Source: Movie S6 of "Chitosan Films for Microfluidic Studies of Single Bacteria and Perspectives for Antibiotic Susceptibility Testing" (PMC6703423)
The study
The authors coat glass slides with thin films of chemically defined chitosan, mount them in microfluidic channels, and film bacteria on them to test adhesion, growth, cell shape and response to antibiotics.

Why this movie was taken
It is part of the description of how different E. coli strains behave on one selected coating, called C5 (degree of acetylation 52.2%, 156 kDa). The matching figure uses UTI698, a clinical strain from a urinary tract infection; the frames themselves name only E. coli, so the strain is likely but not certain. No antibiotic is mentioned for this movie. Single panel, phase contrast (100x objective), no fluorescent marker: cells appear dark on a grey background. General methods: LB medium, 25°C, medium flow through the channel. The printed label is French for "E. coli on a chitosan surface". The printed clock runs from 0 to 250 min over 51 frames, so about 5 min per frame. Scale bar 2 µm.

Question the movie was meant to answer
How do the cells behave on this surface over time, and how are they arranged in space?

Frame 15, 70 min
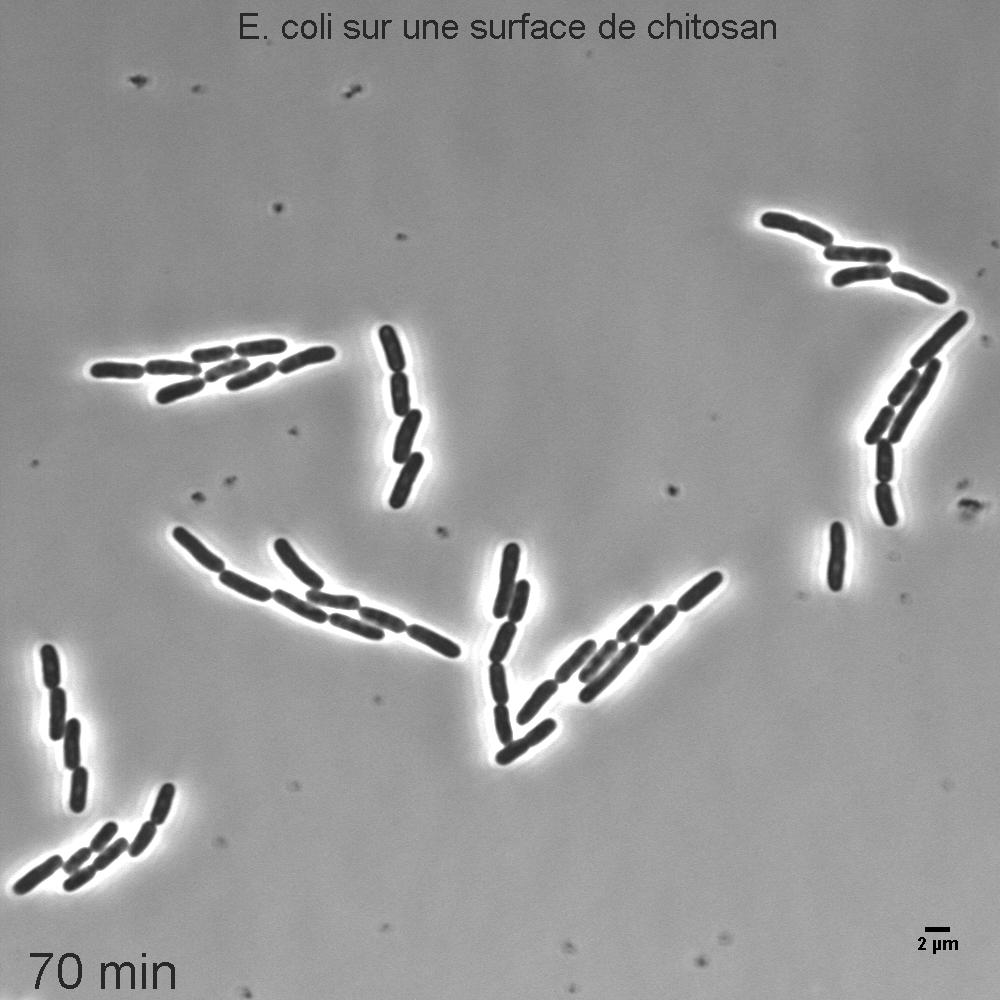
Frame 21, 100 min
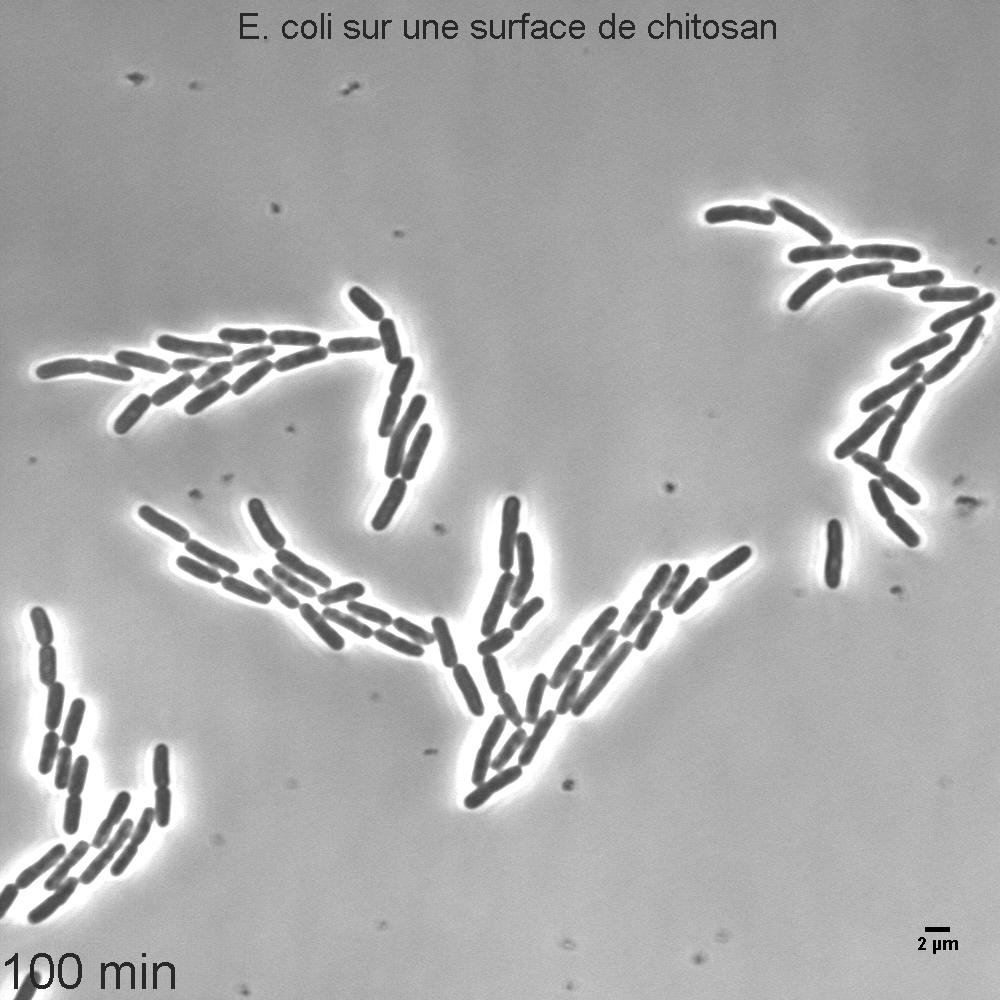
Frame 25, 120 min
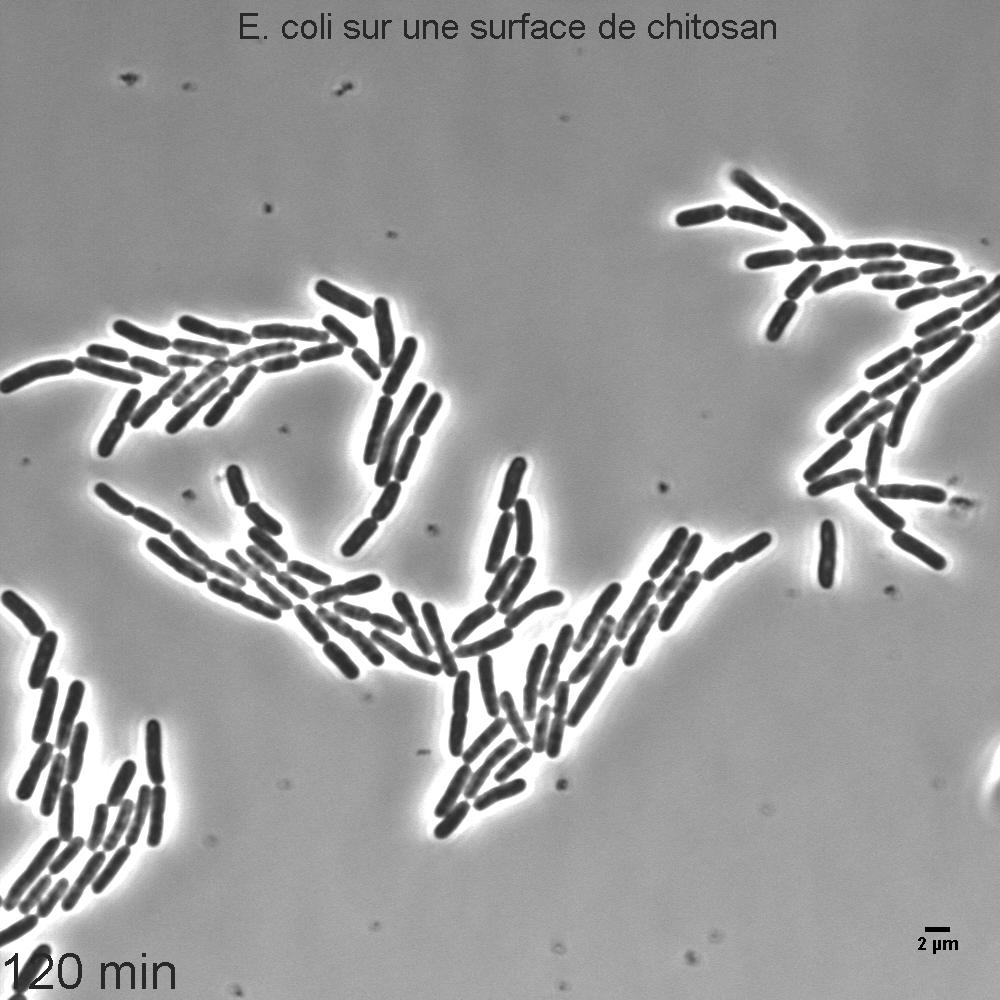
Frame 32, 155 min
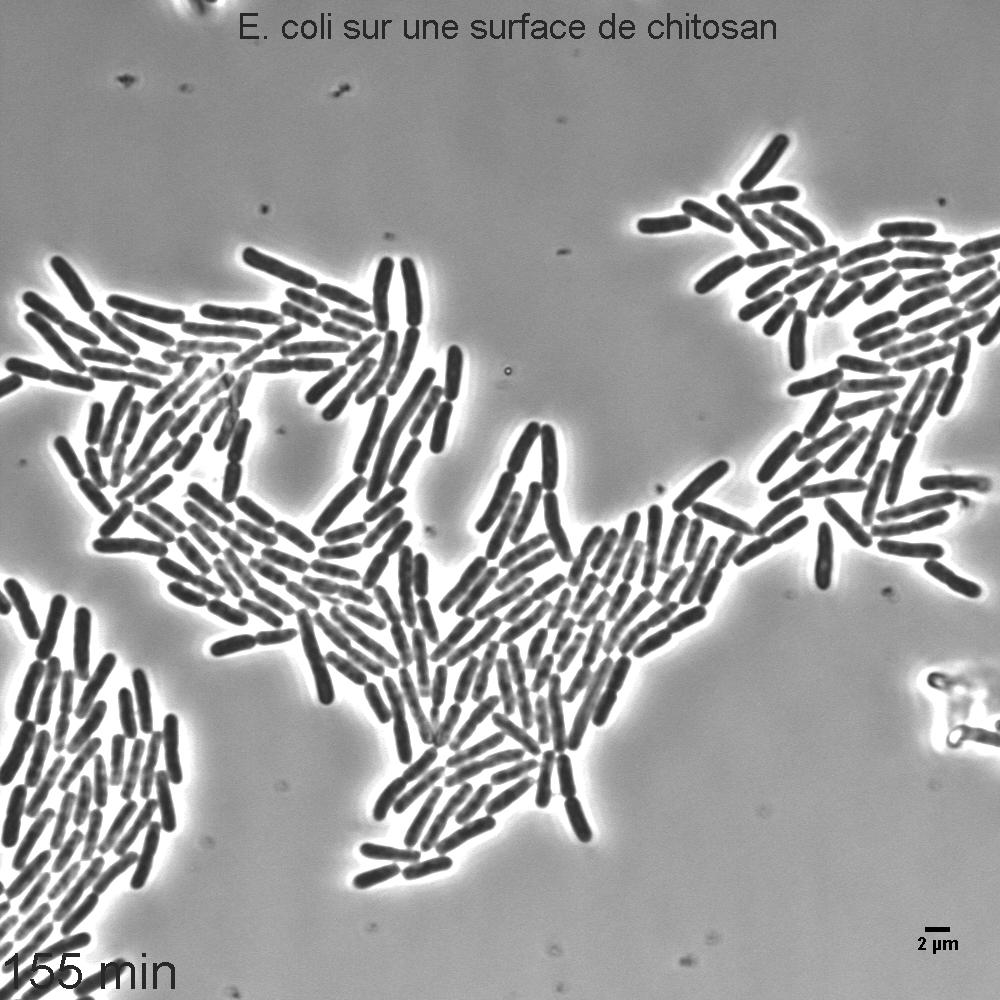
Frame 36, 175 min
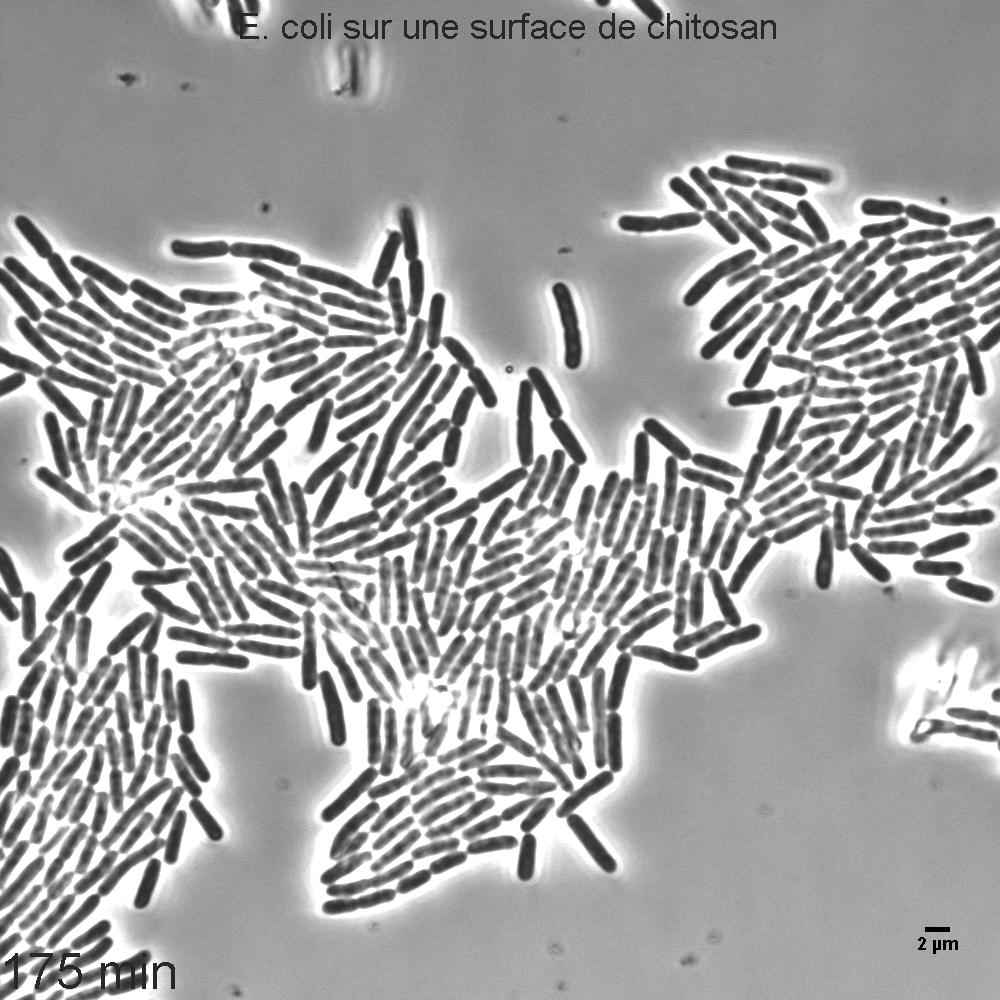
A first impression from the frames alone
Undivided rod elongates at normal speed, slows, then breaks into dense blocks with sharp, flat edges. Seen: the rod grows from about 3 to 8 µm between 60 and 120 min, only to about 11 µm by 155 min, and never constricts. From 185-190 min it shows pale bites, then a clear gap. Inference: the first interval fits the population's roughly 40 min doubling; the second is nearer 75 min. Growth therefore slowed before visible damage, giving an order of division block, growth arrest, then collapse. The remaining pieces stay unusually phase-dark, and a square-ended dark stub near the same place at 220-225 min may be one of them (identity tentative). That looks more like condensed, retracted cytoplasm than burst lysis. Rare spontaneous SOS induction, a prophage or colicin event, or failed chromosome segregation could start such a sequence without antibiotic.

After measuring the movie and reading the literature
Undivided bacterium slows, stops, then its contents retract
In a colony with no antibiotic mentioned, one E. coli cell failed to divide, grew more slowly than its sister's line, stopped at about 12 µm, and then its dark contents came apart into square-edged blocks while its relatives kept growing and dividing.

This is one cell, and no DNA, SOS or membrane marker exists for the movie. What happened can be measured; why cannot.

In a fast-growing E. coli colony with no drug mentioned, one cell took a different course from its sister. They arose in the same short chain at about 45-50 min. The sister doubled in about 33 min and had divided by 85 min; her upper daughter's line doubled every 30 min. The other cell did not constrict in any of 26 frames. It grew from 3.8 µm at 60 min to 12.3 µm at 165 min.

The first reader thought growth normal until 120 min. Against the sister and niece line, in the same patch and optics, it was mildly slow before 80 min (about 44 vs 33 min per doubling over 65-80 min) and clearly slow after 85 min (57.6 vs 30.2 min). Growth was sub-exponential: a curve that turns linear near 83 min fits better than a plain line or exponential, though the rate keeps falling, so strict linearity is not shown. Growth stopped at 165 min. A 4% shortening followed, which bright halos might exaggerate. At 180 min a side notch appeared; by 195-200 min a full-width gap separated square-faced blocks. Population medians stayed at 29-37 min through 185 min. So the order 'missed division, slowing, arrest, collapse' holds in this cell.

The gaps are unlikely to be passing halos: they recur at about the same place on the rod for 30-40 min and the pieces stay roughly in line, although gap width varies from 0.56 to 1.28 µm. The tentative stub at 220-225 min is the upper block. I infer that the cytoplasm retracted inside a largely retained wall. Ampicillin death on C5 looks different: bulge, burst, pale ghost.

Both halves are known separately. Replication-blocked filaments grow sub-exponentially, while filaments blocked only in division do not (PMC11666246). Ciprofloxacin makes cells filament, and their cytoplasm condenses and retracts (PMC8055701). Together these favour a chromosome fault over a simple division block, at about 0.4. An incomplete prophage or colicin event, or an envelope defect, remains open.

The source paper cites the movie only for single-layer colonisation, and Fig. S4 shows another field. No repeat was seen in sampled frames of four other movies, and one long cell in S1 simply divided. The screen within this movie is too crude for a rate. Whether slowing foretells this death needs many undivided cells followed with SOS, nucleoid and membrane reporters.

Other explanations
1. Halo or lifted neighbour: overlap blurs frames 41-44, and halos saturate at 255, but the notch and gap recur at about the same place on the rod for 30-40 min. 0.1 for the whole event.
2. Hidden septa or overlapping cells: no constriction in 26 frames; pieces do not round up or grow. 0.02.
3. Pure division block with healthy DNA: predicts normal relative growth, whereas the rod took 57.6 min against 30.2 for its niece line. 0.1.
4. Prophage or colicin event after SOS: full lysis should empty the cell, yet dark material persists at least 35 min; an incomplete event is not excluded. 0.15.
5. Crowding: the slowing began in a loose chain at the colony edge; crowding may contribute to the later stop and to the 190 min rupture. 0.1 as main cause.
6. Envelope or metabolic defect, inherited damage, local chitosan toxicity: fits slow growth and retraction, less well the absent division at normal width. 0.25.
7. Field-wide residual drug: unlikely, as neighbours grow normally.
Rivals overlap and are not meant to sum to one.

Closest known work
PMC11666246 (opened, passages): replication-blocked E. coli filament sub-exponentially, absolute rate approaching a plateau; FtsZ-depleted multi-genome filaments grow normally. Same: no division plus falling relative growth. Differs: imposed block, labelled DNA, and no terminal retraction in the passages read.
PMC8055701 (opened, passages), nearest for the death: ciprofloxacin and kanamycin cause cytoplasmic condensation with enlarged periplasm; ciprofloxacin cells also filament. Differs: drug at 10x MIC, populations.
PMC4353708 (opened, passages): heterogeneous SOS-driven colicin expression and lysis, with an 'on' state without inducer. Differs: reporter study; no such sequence in the passages read.
PMC12482147 (abstract only): KilR of the Rac prophage inhibits division and elongation.
Left as new: the time order in one cell with no drug mentioned, measured against its sister and niece line. Searches found no such record, but cover only titles and abstracts of open papers.

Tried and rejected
Component-ellipse lengths: touching cells merged and bending inflated the fit; replaced by traced paths. Frame 10 length (2.5 µm) is a trace failure against about 36 px (2.9 µm) by hand; the 40-min doubling obtained with it (frames 10-17) would support the first reader but is not used. Frame 12 may be slightly long (3.79 vs 3.82 µm at frame 13). Central nucleoid from the paler mid-rod: indistinguishable from halo shading (kymograph). Texture before 140 min: too few separate neighbours. Incidence screen: contaminated, so no rate is claimed. Fading after 205 min: not measured because of overlap and saturation.

